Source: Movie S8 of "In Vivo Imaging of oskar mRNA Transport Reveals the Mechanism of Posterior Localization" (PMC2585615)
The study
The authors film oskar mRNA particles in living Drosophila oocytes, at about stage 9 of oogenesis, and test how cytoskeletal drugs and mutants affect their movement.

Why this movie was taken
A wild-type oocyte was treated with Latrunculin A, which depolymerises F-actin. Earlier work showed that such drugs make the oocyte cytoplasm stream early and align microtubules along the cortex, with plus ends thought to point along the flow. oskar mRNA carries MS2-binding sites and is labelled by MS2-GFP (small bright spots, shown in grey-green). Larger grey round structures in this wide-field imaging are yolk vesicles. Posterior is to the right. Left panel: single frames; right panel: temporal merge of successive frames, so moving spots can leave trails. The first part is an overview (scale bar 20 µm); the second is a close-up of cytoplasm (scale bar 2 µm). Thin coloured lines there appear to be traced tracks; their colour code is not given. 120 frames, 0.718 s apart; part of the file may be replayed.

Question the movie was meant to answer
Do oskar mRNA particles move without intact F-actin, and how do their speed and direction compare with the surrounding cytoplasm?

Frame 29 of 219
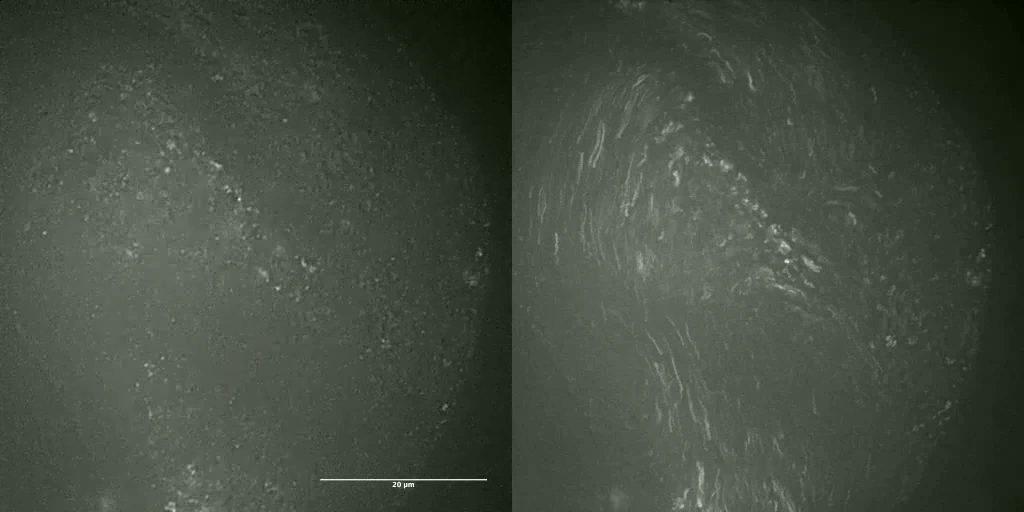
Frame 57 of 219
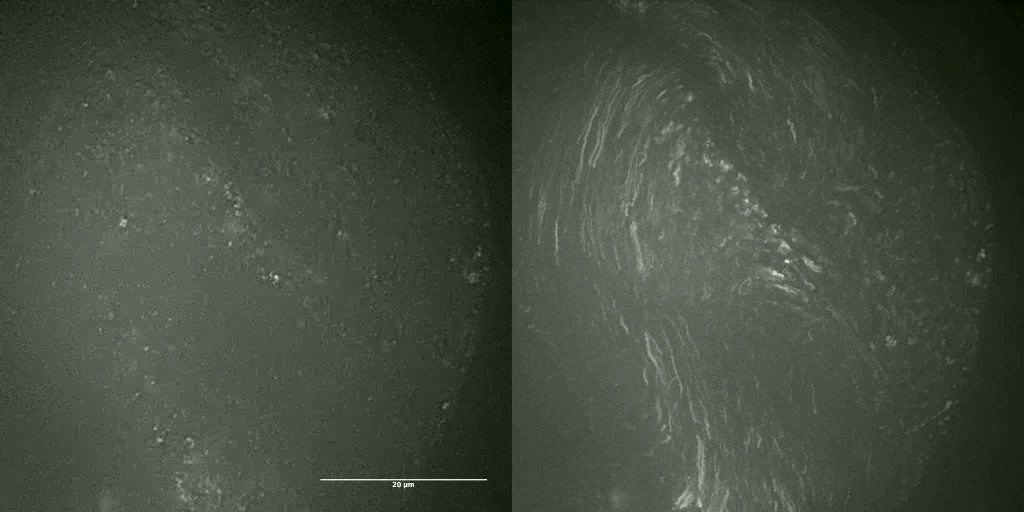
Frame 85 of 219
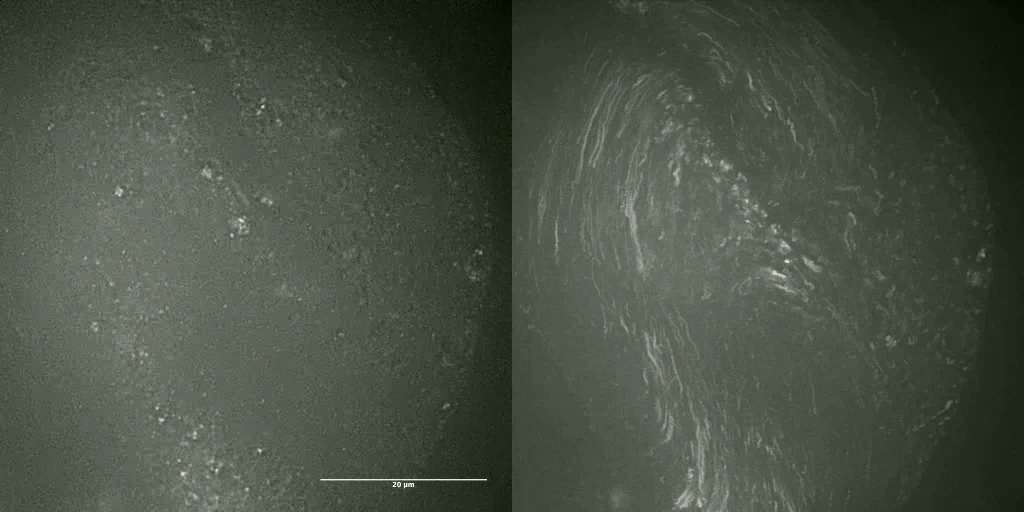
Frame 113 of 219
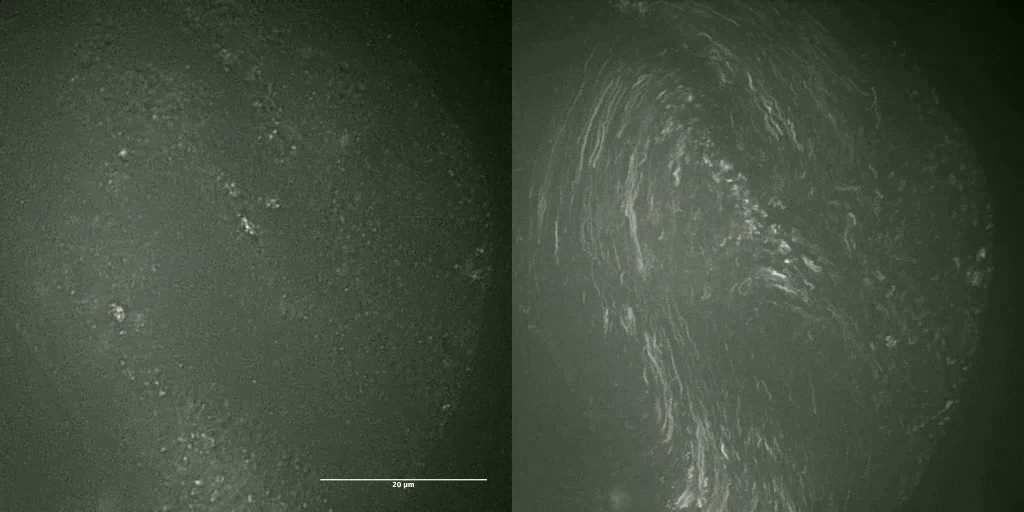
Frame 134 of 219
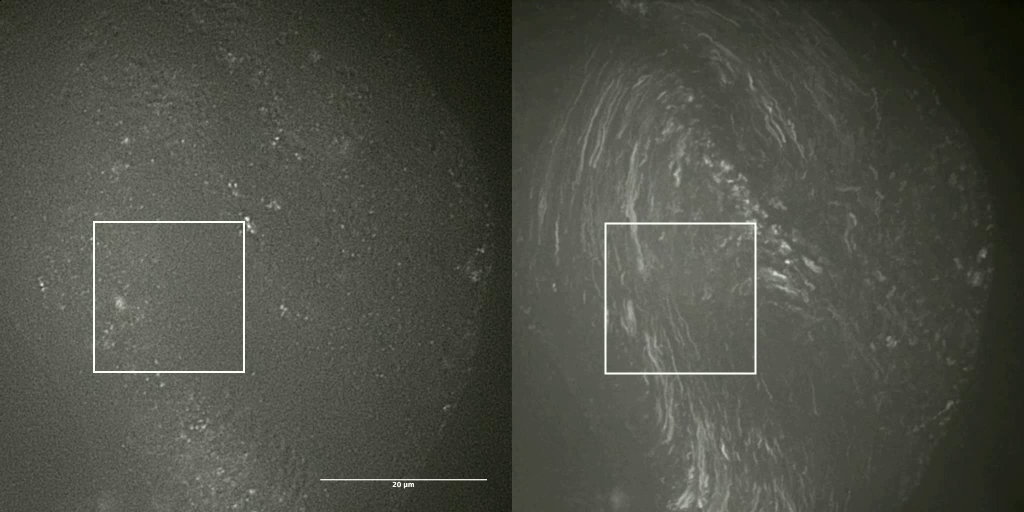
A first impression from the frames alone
Fast oskar runs persist in the streaming oocyte, and all those found go broadly with the local flow. Seen: several small particles move at about 0.5-0.7 µm/s where the surrounding ooplasm drifts at about 0.1-0.2 µm/s, and none was found running against the flow. The magnified path starts oblique to the flow and bends toward it. Known: flow can align microtubules, and kinesin walks toward plus ends. Inference: streaming may give oskar transport a direction set by the eddy instead of the weak posterior bias. For the magnified run, subtracting the drift leaves roughly 0.5 µm/s, so motors may walk at a fairly ordinary speed on tracks that are themselves carried along. The sample is small, and runs against the flow would have a lower net speed and be harder to notice.

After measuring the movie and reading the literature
Most fast oskar RNA particles follow the stream
In one fly egg cell whose cytoplasm was made to swirl by an actin drug, 7 of 9 fast oskar RNA runs went with the swirl and 2 went against it once the swirl was subtracted, which matches what the original paper had already counted and plotted.

oskar mRNA particles in this Latrunculin-treated oocyte make genuine fast runs, most of them with the swirling cytoplasm. The source paper filmed the oocyte to show this, and counted it. Three limits come first: this is one oocyte, microtubules are not labelled, and the ratio of with-flow to against-flow runs is not significant in this movie alone.

The magnified part is not new material: it is overview frames 38-52 enlarged and looped. The traced particle covers about 4.6 µm in 6.5 s, roughly 0.7 µm/s, while neighbouring spots drift at about 0.17 µm/s. I mapped the flow by image correlation, which shows a clear eddy at typically 0.10-0.15 µm/s, and searched for straight runs after subtracting it, with no preferred direction. The traced particle was found unaided. Of 9 runs, 7 point within 45 degrees of the flow, none lie across it and 2 oppose it; at a slightly lower threshold it is 8, 0 and 2 of 10. Twenty jittered controls average about one run or fewer in total and never exceed three. With-flow runs average 0.59 µm/s net and about 0.44 after subtraction, and each exceeds the fastest flow measured within about 7 µm.

The first reader's 'none against the flow' is right for fast motion in the laboratory frame, where 16 of 16 go with the flow. It is wrong once drift is removed. One spot, frames 62-68, clearly moves opposite to its neighbours; the other opposing run is weak, being no faster than nearby flow. Synthetic runs are recovered about equally in both directions, though only about half the time. Alignment with the flow axis is significant (9 of 9, p=0.004); the split of 7 to 2 is not (p=0.18).

The likeliest cause is kinesin walking to plus ends of microtubules combed by the stream. That rests on the paper's kinesin mutants and microtubule staining, not on this movie. That the tracks drift too is untested. An untreated oocyte gave three comparable runs in scattered directions. The kinesin-null and colchicine panels could not serve as controls, because their paired untreated panels were at or below noise.

The paper reports 82% with the flow and 18% against, and speeds above streaming yolk (Figure 4E, F). Earlier work established drug-induced streaming and cortical microtubules; later modelling separates motor velocity from advection. What is left is a flow-subtracted speed from 7-8 runs, which changes no conclusion. Low interest.

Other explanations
(1) Riding an unresolved faster filament of the stream. Tested: all 7 (or 8) with-flow runs exceed the fastest flow measured within about 7 µm. Against that test: flow windows are 64 px, 40-px re-estimates were noisy and read zero flow at two with-flow sites and an implausible vector at a third, so very narrow jets are not strictly excluded. About 5%.
(2) False links in a dense spot field. Tested: null mean 0.6-1.1 against 9-10 observed. Against: at the looser 5-frame setting, threshold 3.5, the null total (about 15) equals the observed 16, so only the strict setting is usable. About 3% for the set; the weaker flow-opposed run could be one.
(3) Bias created by missing opposing runs. Tested: recovery of synthetic runs is similar at 0 and 180 degrees. But the ratio itself is not significant here, so in this movie alone a balanced two-way population on flow-aligned tracks is not excluded (p=0.11-0.18); the paper's larger count makes it unlikely. About 8%.
(4) Flow carriage with no motor. Contradicted by residuals. Under 2%.
(5) The opposing runs: minus-end motor, or plus-end motion on a misaligned microtubule. Cannot be separated here.

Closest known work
PMC2585615 (source; opened): same movie, same direction count, same speed comparison, same conclusion. Left as new: only the flow-subtracted speed (about 0.44 µm/s, 7-8 runs) and two flow-opposed examples, which belong to its 18%.
PMC2034408 (opened): LatrA removes the actin mesh and triggers premature streaming and cortical microtubules; no oskar particle tracking in the passages read.
PMC4580948 (opened): models bound cargo on motor velocity and unbound cargo advected by flow; finds slow stage 9 flows negligible for localisation; not LatrA.
PMC3823658 (opened in part; abstract): dynein associates with oskar particles and some active motility remains in khc nulls; not a streaming study.
PMC7616086, PMC6338466 (abstracts only): self-organised streaming and microtubule ordering.

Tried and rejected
First tracker run returned nothing, rewritten. Threshold 3.0 dropped: null 10 against 13 runs. Five-frame setting dropped: null close to observed at threshold 3.5. Looser minimum speed raised flow-opposed counts to 4-5 (against 9-10 with flow), but several are near-stationary spots, so not counted; if they were real the bias would be weaker still. Forty-pixel local flow too noisy. First S3 control contaminated by title text (31 runs, null 8), redone. S6 and S13 rejected as controls. A check was a syntax error.

